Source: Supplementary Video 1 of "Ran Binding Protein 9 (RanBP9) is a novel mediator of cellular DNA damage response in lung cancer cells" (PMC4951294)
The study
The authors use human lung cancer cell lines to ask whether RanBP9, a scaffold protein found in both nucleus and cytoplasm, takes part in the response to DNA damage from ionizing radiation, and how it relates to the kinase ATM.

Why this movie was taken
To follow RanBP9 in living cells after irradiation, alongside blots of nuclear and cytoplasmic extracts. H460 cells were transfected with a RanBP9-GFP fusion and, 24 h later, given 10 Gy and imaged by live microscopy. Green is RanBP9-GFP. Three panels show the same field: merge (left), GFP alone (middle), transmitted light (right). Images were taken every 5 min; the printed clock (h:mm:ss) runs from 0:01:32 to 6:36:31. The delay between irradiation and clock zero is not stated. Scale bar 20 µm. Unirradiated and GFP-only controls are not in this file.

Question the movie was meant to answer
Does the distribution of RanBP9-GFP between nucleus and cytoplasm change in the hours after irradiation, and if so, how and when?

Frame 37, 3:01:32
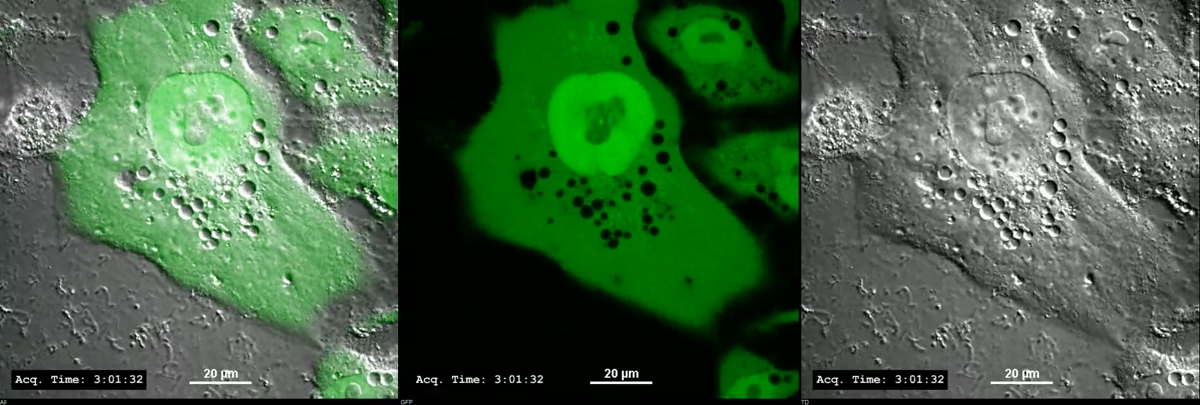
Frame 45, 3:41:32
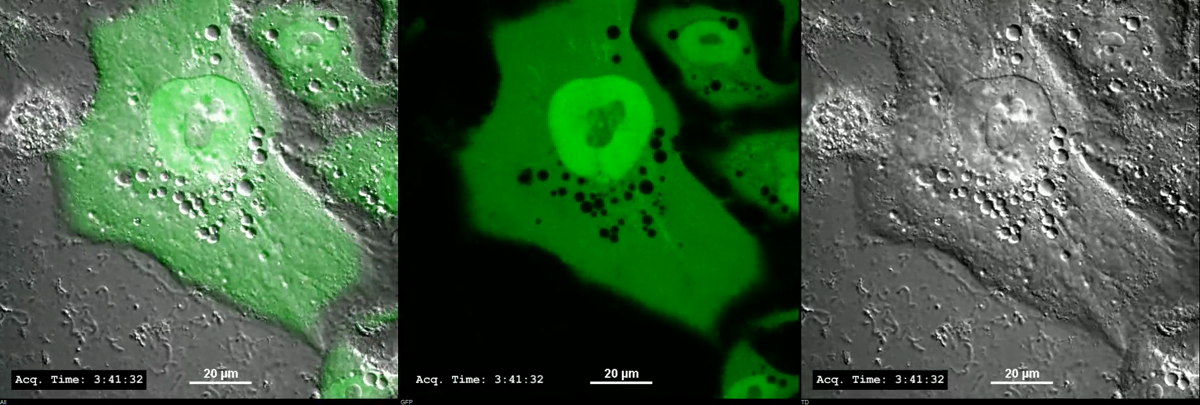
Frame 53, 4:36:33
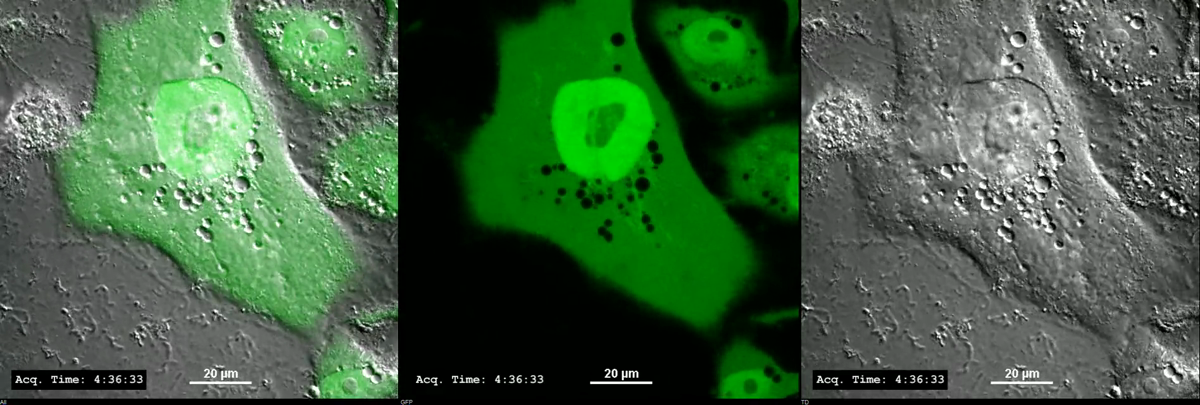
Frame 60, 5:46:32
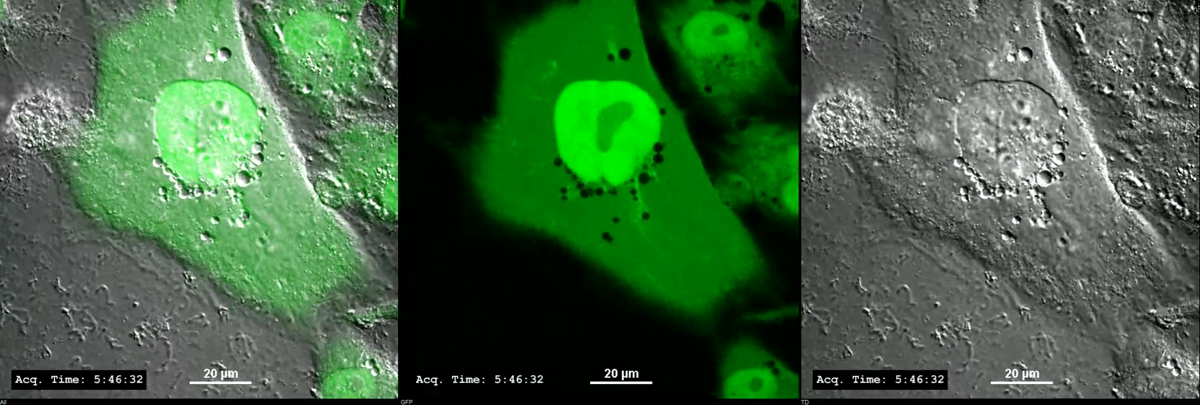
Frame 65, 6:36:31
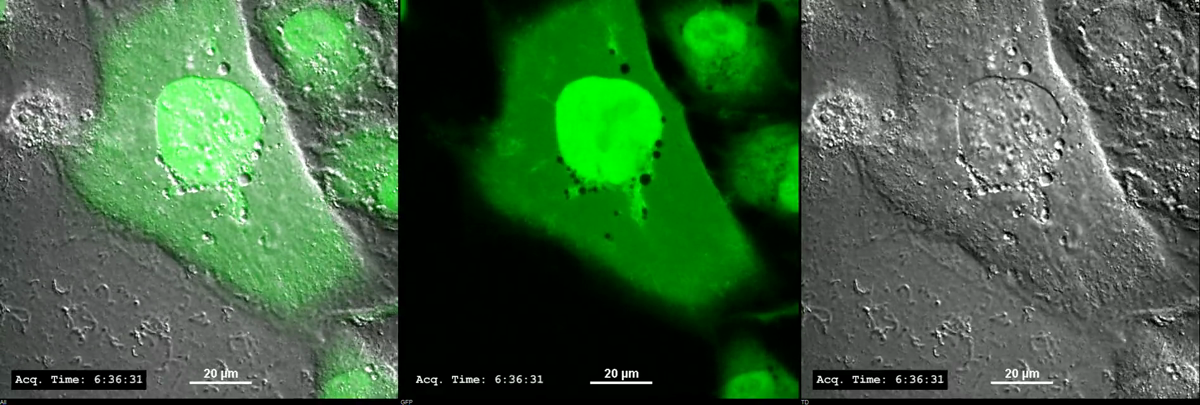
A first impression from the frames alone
Late RanBP9-GFP gathering next to the nucleus has the layout of a forming aggresome or organelle-bound pool. Seen: RanBP9-GFP is smooth in the cytoplasm for hours. Thin streaks then appear beside the cluster (frames 43-50), sharpen into a strand reaching the nuclear edge (55-60) and widen into a granular patch approaching nuclear brightness (61-65). A second small bright patch forms among the bodies at the opposite end of the cluster (57-65), and streaks appear above the nucleus. Over the same period the bodies are drawn in and the nucleus is indented. Established: aggresomes collect near the centrosome by dynein transport and can indent the nucleus, and overexpressed fusions are prone to this. Inference: one inward transport process could link patch, clustering and cleft. The alternatives are RanBP9 binding Golgi, endosomal or autophagic membranes, a tongue of nuclear material (less likely, as the patch is granular), or a focus shift onto a structure that was already there.

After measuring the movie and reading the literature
Bright RanBP9 patch beside the nucleus, late
In one irradiated lung cancer cell, tagged RanBP9 shows a bright patch just outside the nucleus after about four hours, but the imaged slice through all the cells changes at the same time, and RanBP9 clumps beside the nucleus after radiation were already published.

The tests that would settle this cannot be run: there is no Z-stack, DNA dye, organelle or aggresome marker, unirradiated cell or GFP-only cell in the file, and the paper has no second movie. The tests that could be run lean against a simple gathering.

A discrete bright patch beside the nucleus is there, in 1 of 4 cells in view. For about two and a half hours the spot stays within about 9% of the cytoplasm. It leaves baseline at frame 49, is 25% above by frame 55 and 72% above by frame 65, while plain cytoplasm mostly stays within 12%. A second patch on the left rises to 59% above between frames 56 and 65. Neither is clipped. The earliest streaks, frames 43-48, are visible but not clear of noise by this measure. The clock changes from 5 to 10 min steps at frame 50, which exaggerates the late speed.

Over the same period the section through the cells changes. The cell edge begins to blur at frame 35, before the patch. The GFP-dark bodies lose most of their cross-section, also in transmitted light, so one inward transport process is not supported. Nucleoli fill in for the main cell and upper-right neighbour, and by eye in the bottom cell. Patch brightness follows the neighbour's nucleolus even after detrending (rho 0.68, p=0.005). The upper-right neighbour's perinuclear zone also brightens, 1.21 to 1.34, though a cruder fixed box did not rise. Against plain objective drift, substrate debris stays sharp, and the patch precedes nucleolar fading (frame 57). A change in cell height over a fixed plane would fit both.

My reading is a RanBP9-rich juxtanuclear zone brought increasingly into the slice, with an unknown real share (about 45%, inference). Real recruitment (25%), a nuclear lobe (15%) and an early aggresome (10%) remain open. Two patches plus flecks fit one centrosomal aggresome poorly. Radiation as cause is untested.

The source paper does not mention the patch, but Figure 2C shows this cell, and its 6 h panel has the patch as an unmarked orange spot, outside the plotted cytoplasmic region. Its controls are 'not shown'. The idea is known: PMC4058076 reports RanBPM aggresomes beside nuclear invaginations after 10 Gy, from about 60 h. Only a possible earlier onset is left as new, and one cell in one plane does not establish it. Late frames of this movie should not be quantified without Z-stacks.

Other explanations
1) Mainly real recruitment of RanBP9-GFP to juxtanuclear membranes or another organelle: about 25%. For: graded strand-to-patch growth, onset before nucleolar fading, debris sharp. Against: detrended coupling to section signs, edge change precedes it, no markers.
2) True early aggresome: about 10%. For: beside a nuclear notch, and RanBPM aggresomes after 10 Gy are published. Against: published onset about 60 h; at least two patches plus flecks instead of one body; most GFP-dark bodies vanish from the section rather than being simply drawn in; 1 of 4 cells.
3) Tongue or lobe of nuclear material: about 15%. For: meets the nuclear rim, about two thirds of nuclear excess, sits in a pocket bounded by bodies. Against: granular, starts as a thin cytoplasmic strand, second separate patch. No DNA dye.
4) Codec, clipping or bleaching artefact: under 3%.

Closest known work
PMC4058076 (passages opened) is nearest: 10 Gy sends endogenous RanBPM/RanBP9 in HeLa into perinuclear foci, often close to a nuclear invagination, with ubiquitin, dynein and HDAC6, near but not on Golgi; 20.1% of cells. Same: protein, dose, position. Differs: fixed, endogenous, markers, first noticed about 60 h and maximal at 72 h. What is left as new is only a possible onset at about 4-7 h of a GFP fusion in a living H460 cell, unproven.
PMC4319831 (passages opened): ectopic full-length RanBPM is diffuse in both compartments; a deletion mutant gives nuclear aggregates possibly from misfolding; no such patch in the passages read.
PMC5144149 (abstract opening only): overexpressed Cav1-GFP makes aggresomes earlier taken for Golgi; a precedent for an overexpression effect.
PMC4951294 (source, opened): same cell, patch visible in Fig 2C, undiscussed.

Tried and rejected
My first weighting, which put recruitment and slice change on equal footing, was lowered after a check showed coupling surviving detrending and edge change preceding the patch. Thresholded patch area includes nuclear halo. A check normalisation meets the retracting cell edge, so its controls rise too. The left box in a check missed the patch; corrected in a check. The box above the nucleus in a check includes nucleus. Bottom-cell nucleolus segmentation failed. In frames 1-31 patch area and edge width were not significantly correlated (rho 0.32, p=0.08). Synthetic blur shows that the sharpness number responds to blur, not how far the optics must shift to cause it.

